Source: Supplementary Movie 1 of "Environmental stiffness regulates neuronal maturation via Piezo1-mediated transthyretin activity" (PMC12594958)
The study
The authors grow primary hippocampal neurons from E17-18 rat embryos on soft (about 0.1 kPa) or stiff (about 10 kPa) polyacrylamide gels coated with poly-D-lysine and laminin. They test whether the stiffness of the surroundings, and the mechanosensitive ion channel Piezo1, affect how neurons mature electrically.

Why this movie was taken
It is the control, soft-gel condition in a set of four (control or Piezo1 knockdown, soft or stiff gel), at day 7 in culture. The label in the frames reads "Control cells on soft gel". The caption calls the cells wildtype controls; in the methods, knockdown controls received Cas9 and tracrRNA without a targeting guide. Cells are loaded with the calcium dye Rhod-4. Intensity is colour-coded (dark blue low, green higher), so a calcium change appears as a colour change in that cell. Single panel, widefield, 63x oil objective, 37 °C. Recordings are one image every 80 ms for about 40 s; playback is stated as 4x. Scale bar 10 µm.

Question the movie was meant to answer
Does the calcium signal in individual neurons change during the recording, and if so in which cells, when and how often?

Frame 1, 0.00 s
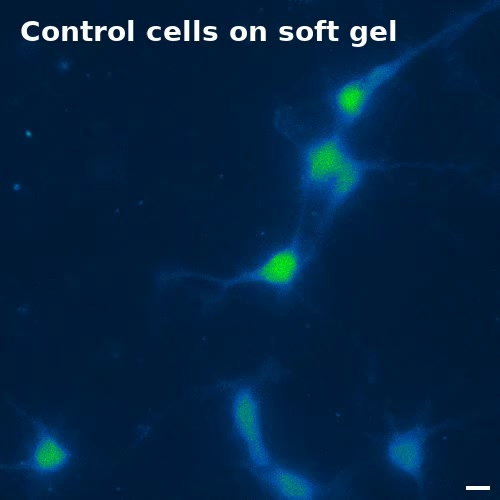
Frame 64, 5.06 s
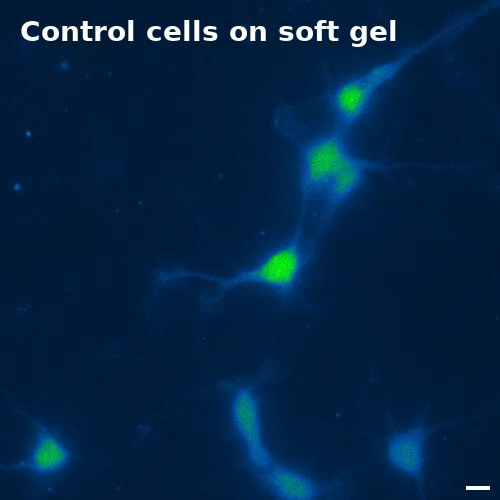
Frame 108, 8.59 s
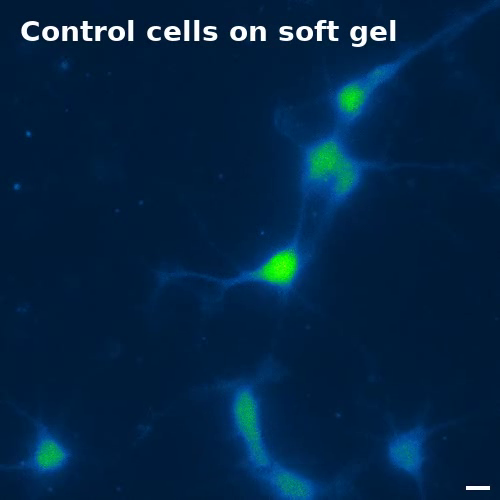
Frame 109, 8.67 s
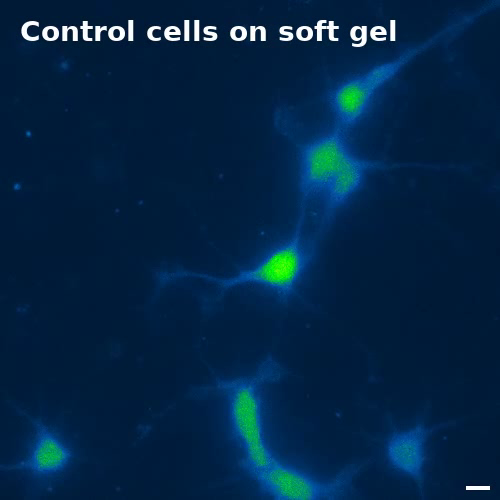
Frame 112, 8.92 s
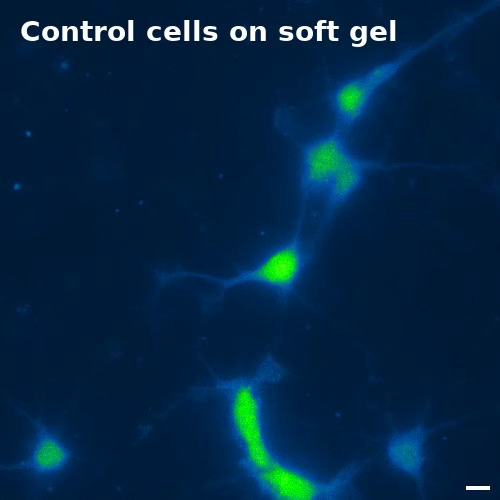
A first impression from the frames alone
All three active units start silent and switch on one after another between about 5 and 11.5 s. Seen: none of the active units shows a transient in the first five seconds. First onsets then come near 5.0, 8.6 and 11.4 s, and two of the units keep firing. The larger cell stays low and flat for more than 11 s, then produces seven bursts in about 23 s. Inference: once active, the thick somata clear so slowly that bursts every three to five seconds keep them above their starting level. The low level at 0 s therefore suggests the larger cell had been quiet for some time before the movie, so the recording probably catches a change from quiescence to repetitive firing. Excitation light or dye photochemistry could depolarise cells, and the imaging may itself have started the activity. A slow diffusible signal, a medium disturbance or chance are alternatives. This matters because activity in a 40 s window is the study's readout.

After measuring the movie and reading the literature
Two neurons go from silence to repeated firing
In this 40-second recording all three independently timed active units begin flat and first fire at about 5, 8.7 and 11.5 seconds, and two of them then fire repeatedly; in the two other active movies only 4 of 9 such units begin flat, and whether imaging light plays any part is untested.

The cause cannot be tested with these files: there is no dark interval, light-dose series or simultaneous electrical recording. What follows separates what is seen from what is not.

Seen: in the soft-gel control, 3 of 3 independently timed active units are flat for the first five seconds (SD at most 0.62 %). They first fire at 5.1, 8.7 and 11.5 s. Two become repetitive, with four and seven events; the lower neuron fires once. Drift, codec and focus do not explain sharp rises confined to cells and dendrites.

The reader's inference of earlier quiet holds for the two repetitive units. Their calcium clears slowly, leaving 57-74 % of the peak at the next event in the larger cell and about a third after 9 s in the elongated unit. A flat floor at time zero therefore implies tens of seconds of quiet (inference). The larger cell's wait exceeds all its later intervals; the elongated unit's does not. Five seconds of shared silence is within chance (P 0.14-0.20).

The other movies narrow the claim. In the two knockdown movies only 4 of 9 units start flat; 5 are already decaying at frame 1. Across 12 units, bleach-corrected level rises from start to end in 8 and falls in 4 (p = 0.52). Repetitive units that only start outnumber those that only stop by 4 to 1, which is not significant. Event counts do not grow with time. The stiff control has no events in 14 objects. Patch recordings in the paper show spontaneous spikes on soft gels.

One pattern favours a link to acquisition. No event precedes about 1.8 s and all first events come by 11.5 s; circular-shift probabilities are about 0.04 and 0.002-0.007. These tests were devised after seeing the data, on three fields chosen for display.

The source paper already plots a silent start: Supplementary Fig. 11b is flat to about 8.5 s and Fig. 3f to about 3 s, without comment. False-looking peaks near 1 s in the processed traces suggest using raw traces for any latency study. Other calcium figures give active fractions only.

Published work shows that hours of blue light can alter unmodified cultures, but brief light did not raise firing in one test. I judge chance capture of spontaneous episodes most likely (about 70 %), with an illumination effect possible (about 20 %) but untested.

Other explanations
1. Excitation light or dye photochemistry triggers or advances firing (about 20 %). For: clustering of first events at 1.8-11.5 s; slow early brightening in some silent cells (up to +4 % in Movie 2, +8 % in one Movie 4 cell by 10 s), which could also be dye, lamp or focus. Against: 5 of 12 units decaying at frame 1, 0 of 14 firing on stiff gel, no rate increase. Earlier viewing light is unknown. No light dose, shutter or dark control appears in the Methods passages read.

2. Medium or stage disturbance before recording (about 5 %). For: would also be time-locked. Against: no drift. Not separable from 1.

3. Slow diffusible signal (about 3 %). The larger cell is 116 px from the lower neuron and starts 6.4 s later; the elongated unit is 162 px away and starts 3.6 s later. This does not fit simple outward spread.

4. Display, codec, focus or bleaching artefact (<2 %). Cell-confined sharp rises at different times exclude it for the onsets.

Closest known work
Nearest: the source paper, PMC12594958 (opened). Supp. Fig. 11b plots the same kind of silent start then repeated firing. What is left as new is only the measured latencies and start states; no new mechanism.

PMC6751372 (opened, passages): hours of blue, not red or green, light raise activity-regulated genes in cultures without opsins; short exposure did not increase action potential firing. Same: light on unmodified neurons. Differs: no calcium dye, gene readout. Its firing result weighs against rival 1.

PMC6946540 (opened, passages): blue-light gene induction in rat cortical cultures through phototoxic interaction with medium (complete Neurobasal). Differs: genes, no seconds-scale onset.

PMC7642238 (opened, passages): medium vitamins cause phototoxicity, mainly below 500 nm. Differs: human neurons, no onset latency.

PMC9399774 and PMC3587568: search openings only, not opened. The first concerns spontaneous calcium transients in developing cultures; the second, slow oscillations in TMRM-loaded hippocampal neurons on prolonged exposure.

Eight searches returned no paper measuring first-transient latency from illumination in Rhod-4-loaded neurons; a limited search.

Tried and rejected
Against a start-linked change:
- Units already decaying at frame 1: 5 of 12.
- Corrected end/start level: 8 of 12 up, 4 down, p = 0.52.
- Onset-only against offset-only: 4 against 1, p = 0.38.
- First latency against silence at the end: medians 3.75 and 7.0 s, p = 0.11.
- Pooled event rate does not rise: 15, 18, 14, 12.
- Sustained units alone: maximum latency unremarkable, P about 0.7.
- Silence of all three main units for 5 s: P 0.14-0.20.
- Larger cell's 11.5 s wait under circular shift: P = 0.13.

Weak points of the tests that favour it: dropping one Movie 3 cell that shares events with a neighbour moves the mean-latency test to 0.066. Late events at 10 % of first size are mostly missed, at 30 % always found. Units in a field are not fully independent.

